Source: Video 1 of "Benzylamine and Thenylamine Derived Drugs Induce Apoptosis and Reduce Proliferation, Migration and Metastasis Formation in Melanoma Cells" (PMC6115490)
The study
The authors test a group of small molecules derived from benzylamine and 2-thiophenemethylamine (thenylamine) on mouse and human melanoma cells, in culture and in mice carrying melanoma cells. F10503LO1, a benzylamine derivative, is the lead compound.

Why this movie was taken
It accompanies transwell migration assays and records cultured mouse B16F10 melanoma cells in a Cell Observer microscope at different doses of the drug. Three grey-scale panels are shown, labelled in the frames: vehicle (top left), 100 nM F10503LO1 (top right) and 500 nM F10503LO1 (bottom centre). No fluorescent marker is mentioned for this recording. The frame interval, total duration, time of drug addition and scale are not given, and no clock or scale bar is visible in the frames supplied. The panels appear to be separate clips placed together; whether they run in step, loop or stop at different times is not stated.

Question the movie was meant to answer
Does F10503LO1 affect the motion of B16F10 cells, and does any effect depend on dose?

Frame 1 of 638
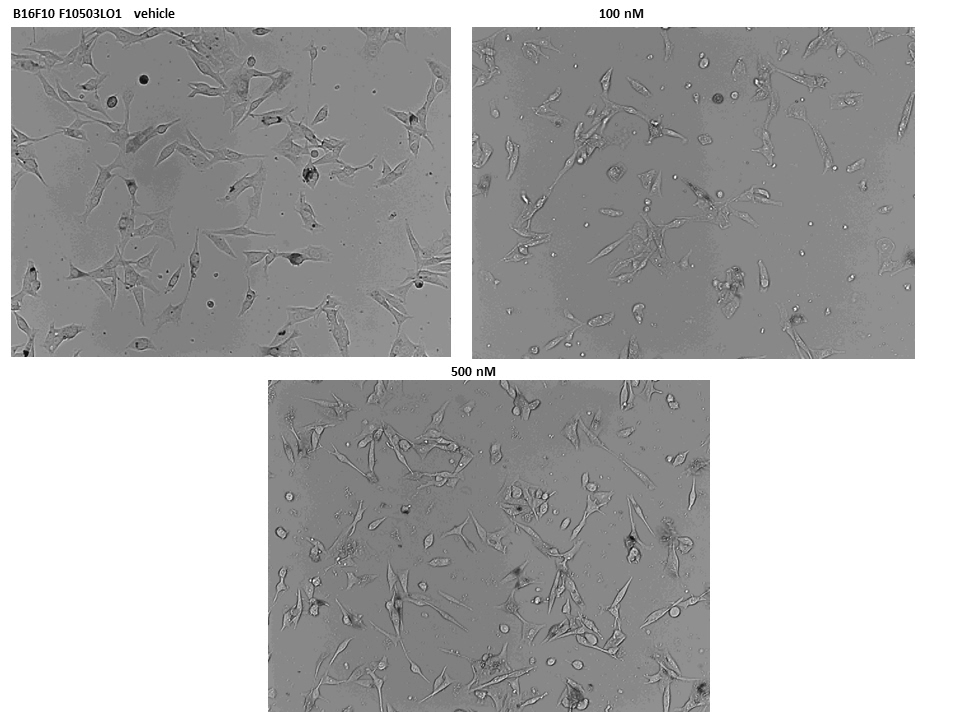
B16F10 cells are a highly metastatic mouse melanoma line that crawls as individuals. In cells of this kind, Rac- and Arp2/3-driven actin polymerisation pushes a protrusion forward, integrins grip the substrate, and RhoA-driven actomyosin contraction pulls the rear in. The experiment asks whether F10503LO1 disturbs that cycle, and whether 500 nM does so more than 100 nM. Its target cannot be read from these images.

In all three conditions most cells are attached and polarised, spindle-shaped or triangular with tapering processes, so adhesion and a working cytoskeleton are in place. The cultures are sub-confluent: cells touch in loose chains but have open substrate to move into. A few vehicle cells hold dark material, probably melanin, though condensed dying cells can look similar. Scattered round cells could be mitotic, loosely attached or dying; one frame cannot separate these.

The treated cultures, especially at 500 nM, also contain clusters of small vesicle-like bodies beside cells, resembling the blebs and fragments of apoptotic cells. Because the time of drug addition is unknown, this may be early toxicity or a difference between cultures already present; focus also differs between panels, which affects how visible such bodies are. Motility itself cannot yet be judged; this frame only sets the starting positions.

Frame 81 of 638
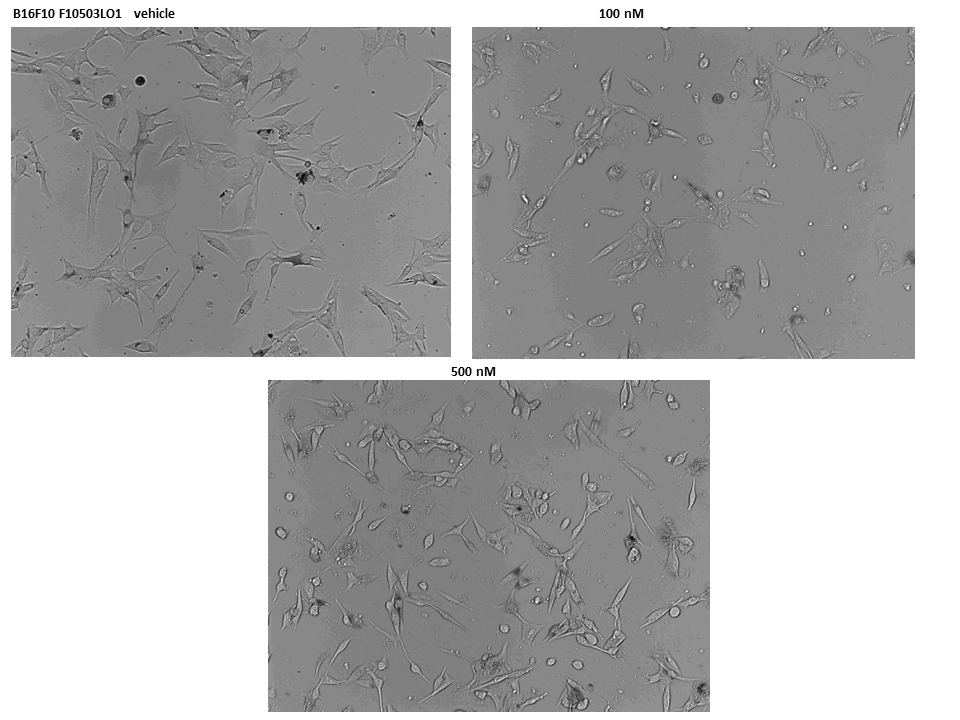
The vehicle B16F10 cells are actively remodelling and crawling, so untreated cells here have a working cycle of protrusion, adhesion and rear retraction. The darker cell right of centre changes from a compact body into a flattened, branched shape with thin processes, and an elongated cell in the upper part of the culture sends a broad branched arm into open substrate. Such shape changes probably reflect actin-driven protrusion at several edges before one front dominates. Neighbours keep making and losing contacts rather than moving as a sheet. The cells jump further than usual at the clip's fourth image, probably because of a longer pause in recording rather than a burst of crawling.

Death also occurs without drug: near the upper left, one cell rounds up and then becomes a lobed cluster, and later a second lobed cluster forms beside a pigmented cell. Both are most consistent with apoptotic blebbing. The vesicle clusters at 500 nM are therefore weaker evidence of drug toxicity than I suggested.

Both treated cultures are unchanged, including their loose round cells and debris. Living or dead material would normally shift at least slightly, so these clips are probably paused; this is not evidence of inhibited migration.

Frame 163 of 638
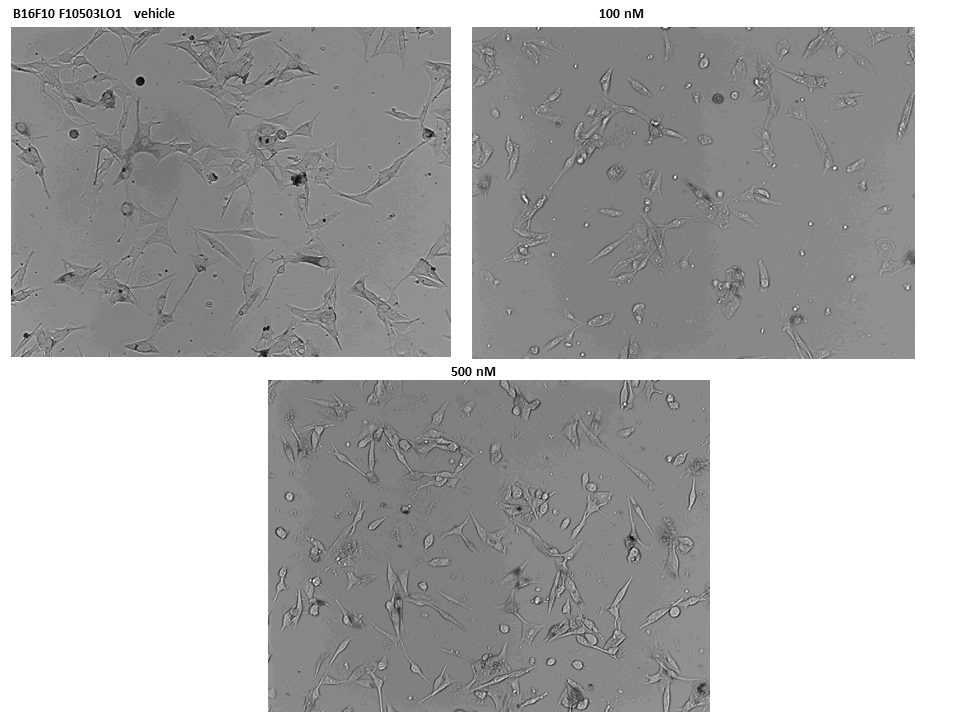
The vehicle B16F10 cells keep crawling, and one probably divides. The dark cell in the upper left extends a broad arm toward neighbouring cells and meets them, forming a bridge with smooth concave edges. Such arcs suggest contractile actin tension between adhesion sites. Loose contacts like this are still being remade elsewhere rather than maturing into a sheet.

Early in the interval a spread cell pulls in and becomes one large smooth sphere, holds that shape for only about two successive images, and is then replaced by a spindle-shaped body beside a re-forming spread cell. Brief rounding followed by two respreading neighbours fits mitosis, although cleavage itself is not resolved.

Other vehicle cells round in a different way. The lobed cell at the upper left stays lobed for most of the interval and ends as a smooth dark sphere, and the lobed cell beside the pigmented cluster also becomes a smooth sphere and stays round. Blebbing that long, followed by swelling, is more like apoptosis than mitosis. A pigment-bearing cell in the middle of the culture also contracts into a lobed cluster, probably a third death. Below the bridge, a cell draws in to a compact body but keeps thin processes, so it is contracted rather than detached.

Both treated panels still show no change, supporting paused playback rather than drug-arrested cells.

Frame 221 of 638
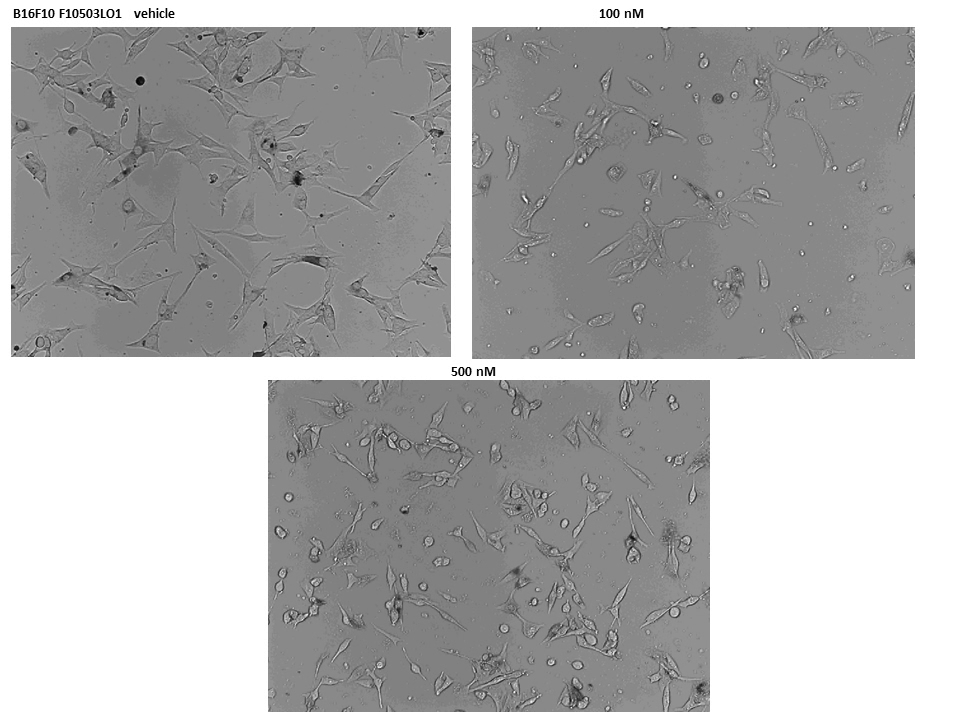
The 500 nM B16F10 cells now move and change shape, so the drug has not frozen them. Their clip starts only late in the interval, and already at its first new image several spread cells have shortened or become round. In the left-central part of that culture a flattened oval cell is replaced by two abutting round bodies. Division could explain the pair, but chromosomes are not visible; loss of adhesion, contraction or early death could explain it and the other rounded cells.

Vehicle cells kept remodelling through most of the interval. The dark bridging cell extended its lower arm, while its curved bridge persisted, so contacts can hold under tension as protrusion continues. The round cell beside the dark cluster shrinks and then disappears between two images. The tapered cell next to it was there all along, so detachment or lysis of a dying cell is more likely than respreading. The compact cell below the bridge stays attached, but its long process thins and leaves a fragment behind on the substrate, as happens when a retracting tail breaks off.

The vehicle then stops changing as 500 nM starts, while 100 nM remains still. The clips therefore probably play in turn, and this difference says nothing about relative migration.

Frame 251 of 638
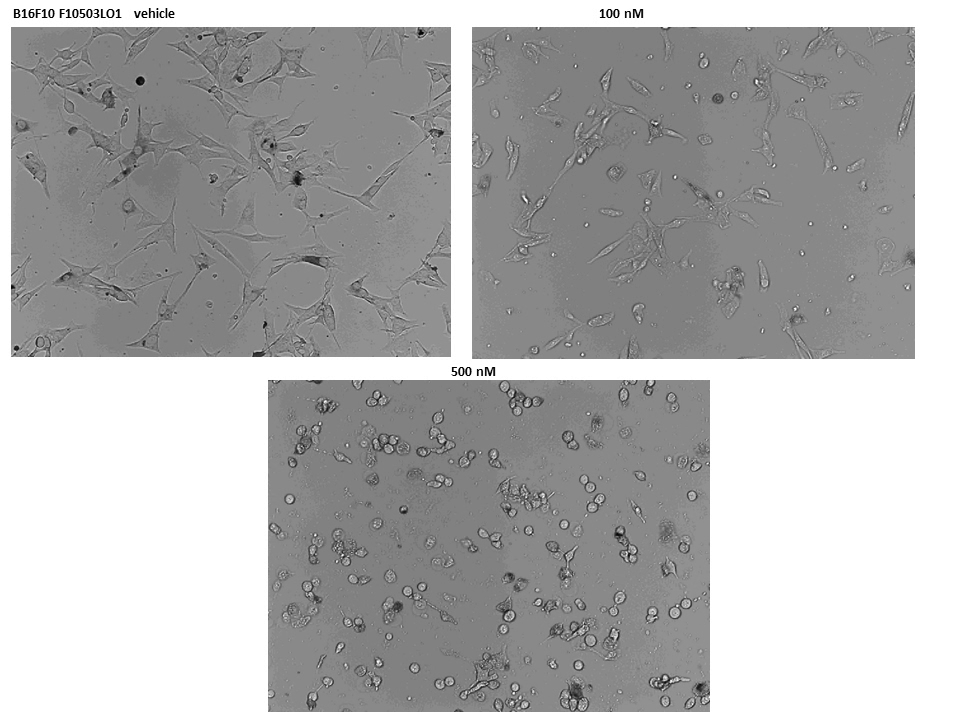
The 500 nM B16F10 cells are losing their spread, polarised shape. Spindle cells first shorten, and by the clip's fourth image most of the culture has rounded; only a few cells keep thin tails, probably still held by residual adhesions. The steepest change falls between two successive images. The vehicle clip made an unusually large jump at the same point, so the recording probably paused there, and how nearly synchronous the rounding was cannot be read. Rounding this widespread is hard to explain by mitosis, so the abutting pair is more likely part of this collapse than a division. Integrin adhesions are probably releasing while cortical actomyosin contracts, which removes the grip needed for crawling.

Toward the end, some rounded cells turn granular and fainter, and a cluster in the left-central part breaks into vesicle-like lobes. This suggests progression to death, although without a viability marker apoptosis, necrosis and loss of focus as cells lift cannot be separated.

Vehicle cells stayed mostly spread across their own jump, which supports drug toxicity. A shared handling disturbance is therefore less likely, but a fault in one well is not excluded. The 100 nM clip remains still, so dose dependence is untested.

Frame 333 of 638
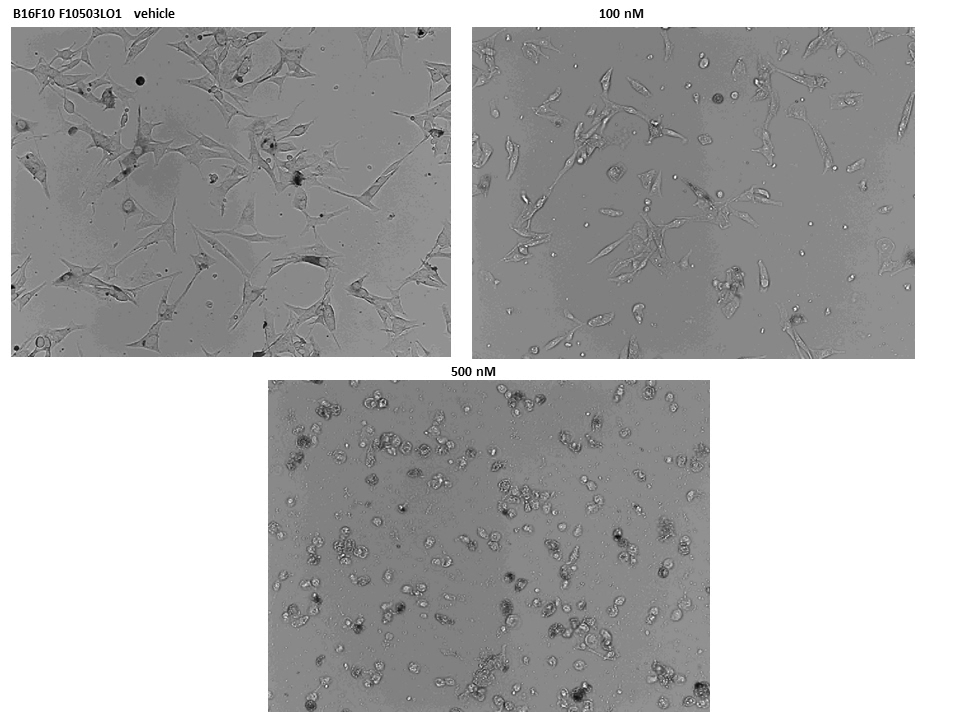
The rounded B16F10 cells at 500 nM are now dying rather than passing through reversible rounding. Over the first half of the interval they change one after another from smooth spheres with crisp rims into granular, low-contrast bodies, some shrunken and dark, and the last tails withdraw or fragment. A few cells hold a sharp edge longer, including one at the right that loses it only near the end. Because neighbours change at different times but stay in place, loss of focus is a poor general explanation.

Losing the rim means the cell's refractive contrast has fallen, probably because its membrane fails and cytosol leaks out. Together with the persistent lobed clusters, this would fit apoptosis ending in secondary necrosis, but primary necrosis remains possible.

Later the culture hardly changes and no cell clearly respreads, which weakens a mild, transient disturbance as the cause. Any lost migration at this dose is therefore confounded by death. The vehicle and 100 nM clips remain still, so dose dependence is still untested.

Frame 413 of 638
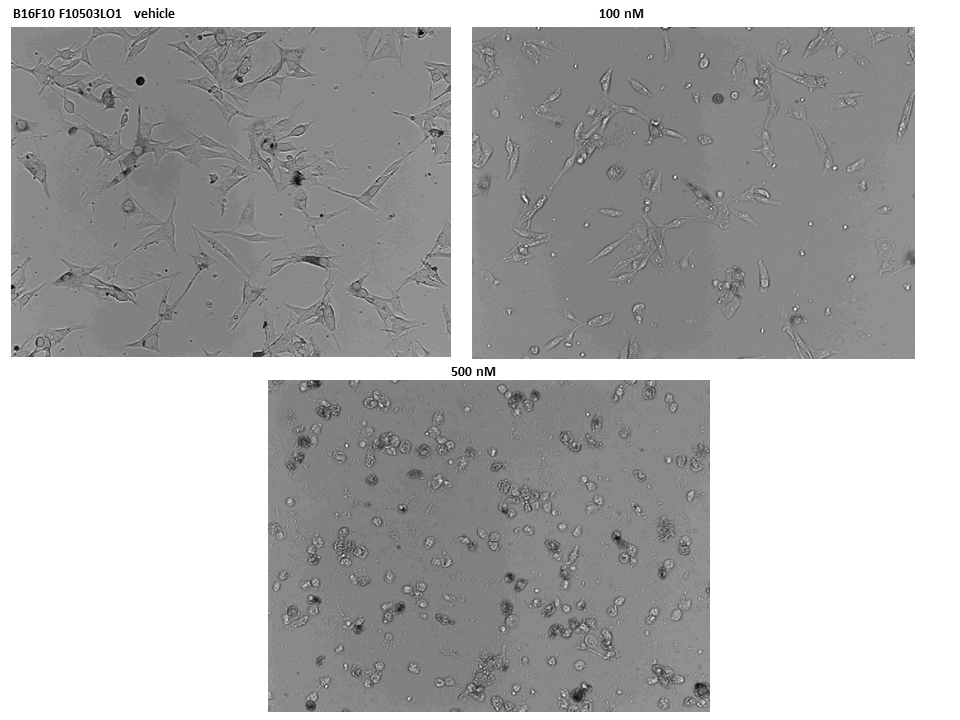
The B16F10 cells at 500 nM have reached an end state: no cell visibly respreads, extends a protrusion or crawls, and the granular bodies and lobed clusters stay almost exactly where they were. New images keep arriving throughout, so this stillness belongs to the culture and not to a stopped clip. Vehicle cells became largely unrecognisable in shape over ten successive images, whereas these bodies show no measurable shift over the same number. This lack of recovery fits the death inferred earlier, since living rounded cells would usually bleb, reattach or divide if given enough time. The unknown frame interval still limits how long that stillness lasted.

The remains have not washed away or broken down visibly, so they probably rest on the substrate by residual adhesion or simple settling. Some stay very dark. Melanin, a stable polymer, could persist in dead cells, although compact condensed remains could look the same.

The vehicle and 100 nM clips are unchanged, so they add no evidence about dose or relative migration.

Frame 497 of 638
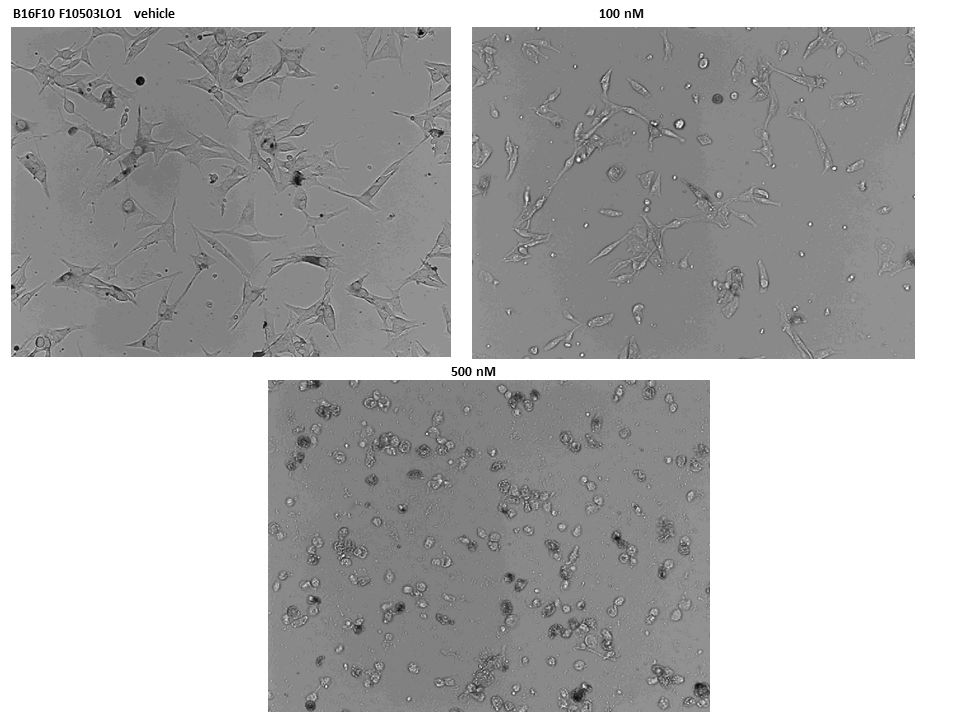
A B16F10 cell at 100 nM has probably come loose and is moving across the culture, while the cells around it keep their grip. From mid-interval a compact body enters at the upper edge, lobed at first. It advances fast, then slows beside a branched cell, where it becomes smoother and rounder. It shows no leading process and outpaces its spread neighbours, so passive drift and settling of a detached mitotic or dying cell fit better than crawling. Bleb-driven amoeboid movement could also give that lobed outline.

The surrounding cells remain spindle-shaped or spread, with their processes in place, and hardly change from one image to the next. This clip began only as the 500 nM clip ended, and it has already advanced by about a dozen images; the 500 nM cells had mostly rounded by their fourth. All three clips step at the same pace and make an unusually large change at their fourth image, which suggests one shared recording schedule. If so, adhesion survives at 100 nM well beyond the time at which it failed at 500 nM, while crawling is already scarce.

The dead 500 nM culture and the vehicle cells show no further change.

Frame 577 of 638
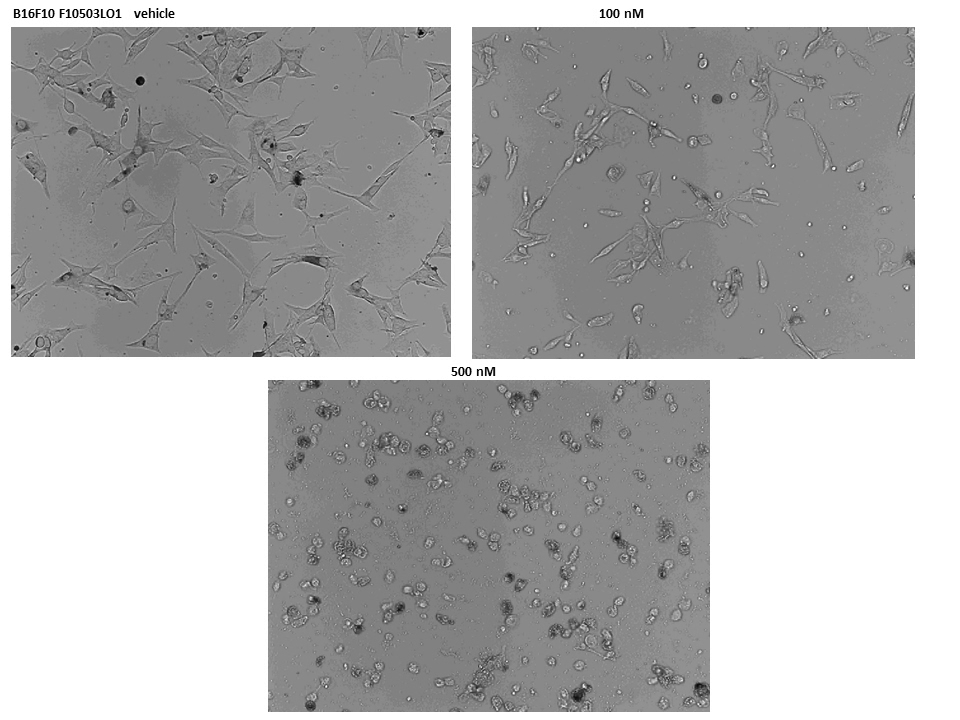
A single B16F10 cell at 100 nM is probably dying. The loose cell turns from a smooth sphere into a cluster of bright lobes, then becomes smooth and round again as it shifts a short way to lie between the tip of the branched cell's process and a diamond-shaped neighbour. It then loses its crisp rim and stays as a faint, granular body. Blebbing, swelling and then loss of refractive contrast fit apoptosis, possibly ending in membrane failure, like the last steps seen at 500 nM. Apoptotic cells that are not engulfed do progress to such permeabilisation in other systems (PMC8720079). This makes mitosis or amoeboid crawling less likely, though a change in focus or flattening back onto the substrate could also dim the rim.

Its neighbours stay spread and barely move: over ten successive images their shapes show no measurable shift, whereas vehicle cells were largely unrecognisable after the same number. Motility is therefore probably suppressed while adhesion is kept. The lobed phase lasts roughly as many images here as in the dying vehicle cells, which argues against a very different frame interval. Vehicle cells also showed scattered probable deaths, so one dying cell is not evidence of toxicity at this dose. The vehicle and 500 nM cultures are unchanged.

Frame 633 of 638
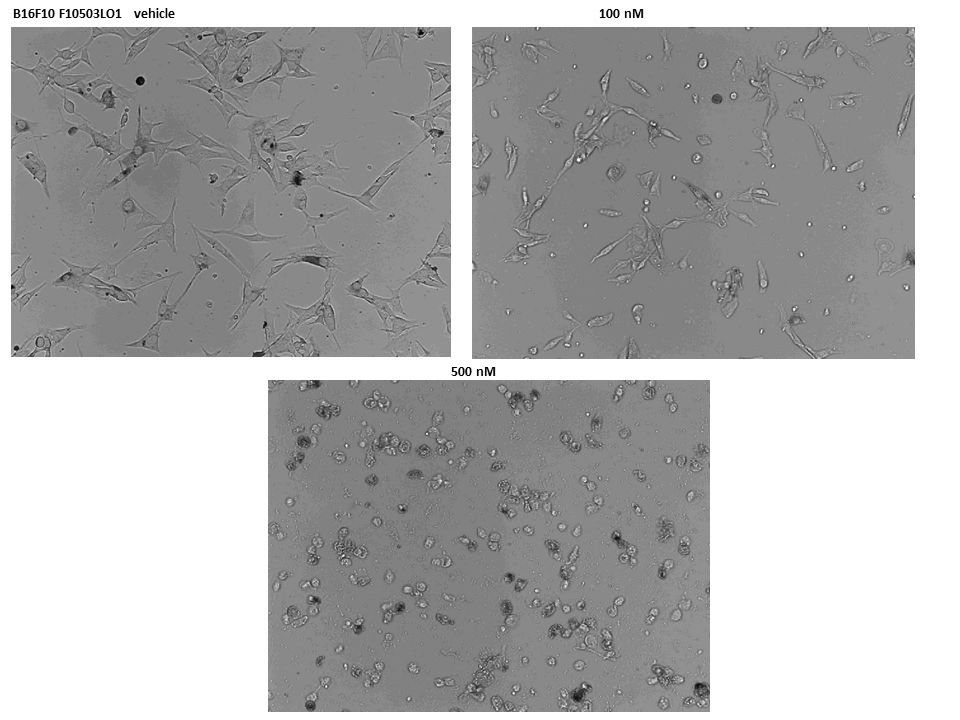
At 100 nM, the loose B16F10 cell slips out from between the branched cell's process and the diamond-shaped neighbour, while its spread neighbours keep their grip. It barely shifts in the first half, slides away in the second half, then slows, staying round and showing no visible leading edge. That pattern suits weak attachments giving way, followed by passive drift, although small blebs could be missed. The loose round bodies nearby stay put, so a general current is not enough to explain it unless they are stuck down. The cell ends with a fairly distinct rim around granular contents, so death is likely but membrane failure is unproven.

The other 100 nM cells stay spread with almost no crawling, and no division is seen among them. From the clip's fifth image to its end, nearly all keep both shape and place, about as still as the dead 500 nM culture. Living, motile cells should fidget more than this, so protrusion is probably strongly suppressed; shape alone cannot show whether every spread cell is still alive.

The dead 500 nM culture does not change. Widespread rounding therefore appears only at 500 nM, while loss of crawling appears at both doses. With similar numbers of images at one pace and a shared jump, a mismatch of clip times is now an unlikely explanation, though one field per dose leaves the result provisional.

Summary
B16F10 cells crawl individually; in such cells, actin-driven protrusion pushes forward, integrins grip and actomyosin contraction retracts the rear. The clips play in turn, each with about 40 images at the same pace: vehicle (to about frame 209), 500 nM (about 211 to 425), then 100 nM (about 425 to the end). Vehicle cells extended branched arms, made and lost contacts, formed tension-like bridges and probably divided, and at least three probably died by apoptosis. The 500 nM cells began spread, shortened at once and had mostly rounded by their fourth image (about frame 241), as adhesion probably released and the cortex contracted. By frame 333 most were granular, shrunken or fragmented; none recovered before the clip ended, which indicates death, probably apoptosis with secondary necrosis, although primary necrosis is possible. The 100 nM cells kept their spread shapes but barely crawled. One loose cell blebbed, rounded and drifted among them; it was probably dying, but this is unproven.

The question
The movie answers largely yes, within one field per dose. At 500 nM, crawling ends because the cells round up and die (frames 221 to 333), so the loss of motion cannot be separated from toxicity. At 100 nM, 97% of the sampled cell patches could still be recognised almost in place after 35 images, against 15% in the vehicle culture, so motility appears strongly reduced without loss of adhesion. A different frame interval could mimic this, but all three clips make an unusually large change at their fourth image, as if one recording had paused, and blebbing lasts a similar number of images in vehicle and 100 nM cells. A shared schedule is therefore likely, though not stated. The effect looks dose-dependent in kind: stillness at 100 nM, collapse and death at 500 nM. Differences between wells, and viability of the still cells, remain untested.

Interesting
First, the 500 nM cells rounded early, mostly by one image, but lost their crisp rims one by one. A failure of adhesion or contractile control may precede death that varies between cells. I am moderately confident of the sequence, less of its cause; the probable recording pause hides how synchronous the rounding was. In the paper's other movie, MalMe cells at 200 nM also round progressively, but no vehicle panel is shown with them. Actin and paxillin reporters imaged with annexin V and a membrane-impermeant dye, with and without ROCK or caspase inhibitors, would test it.

Second, cells at 100 nM stayed spread yet almost as still as the dead 500 nM culture, and I saw no clear division among them. Protrusion and cell-cycle progress may be suppressed below the lethal dose, or some cells may have died without detaching. Confidence in the stillness is high, in its cause low. Time-stamped tracking, a viability dye, EdU labelling and drug washout would show whether it is real arrest and reversible.

Third, vesicle-like clusters sat beside 500 nM cells before the collapse. They could be early apoptotic fragments, or debris already in the culture. Confidence is low; imaging the same field before and after drug addition, with annexin V, would separate these.

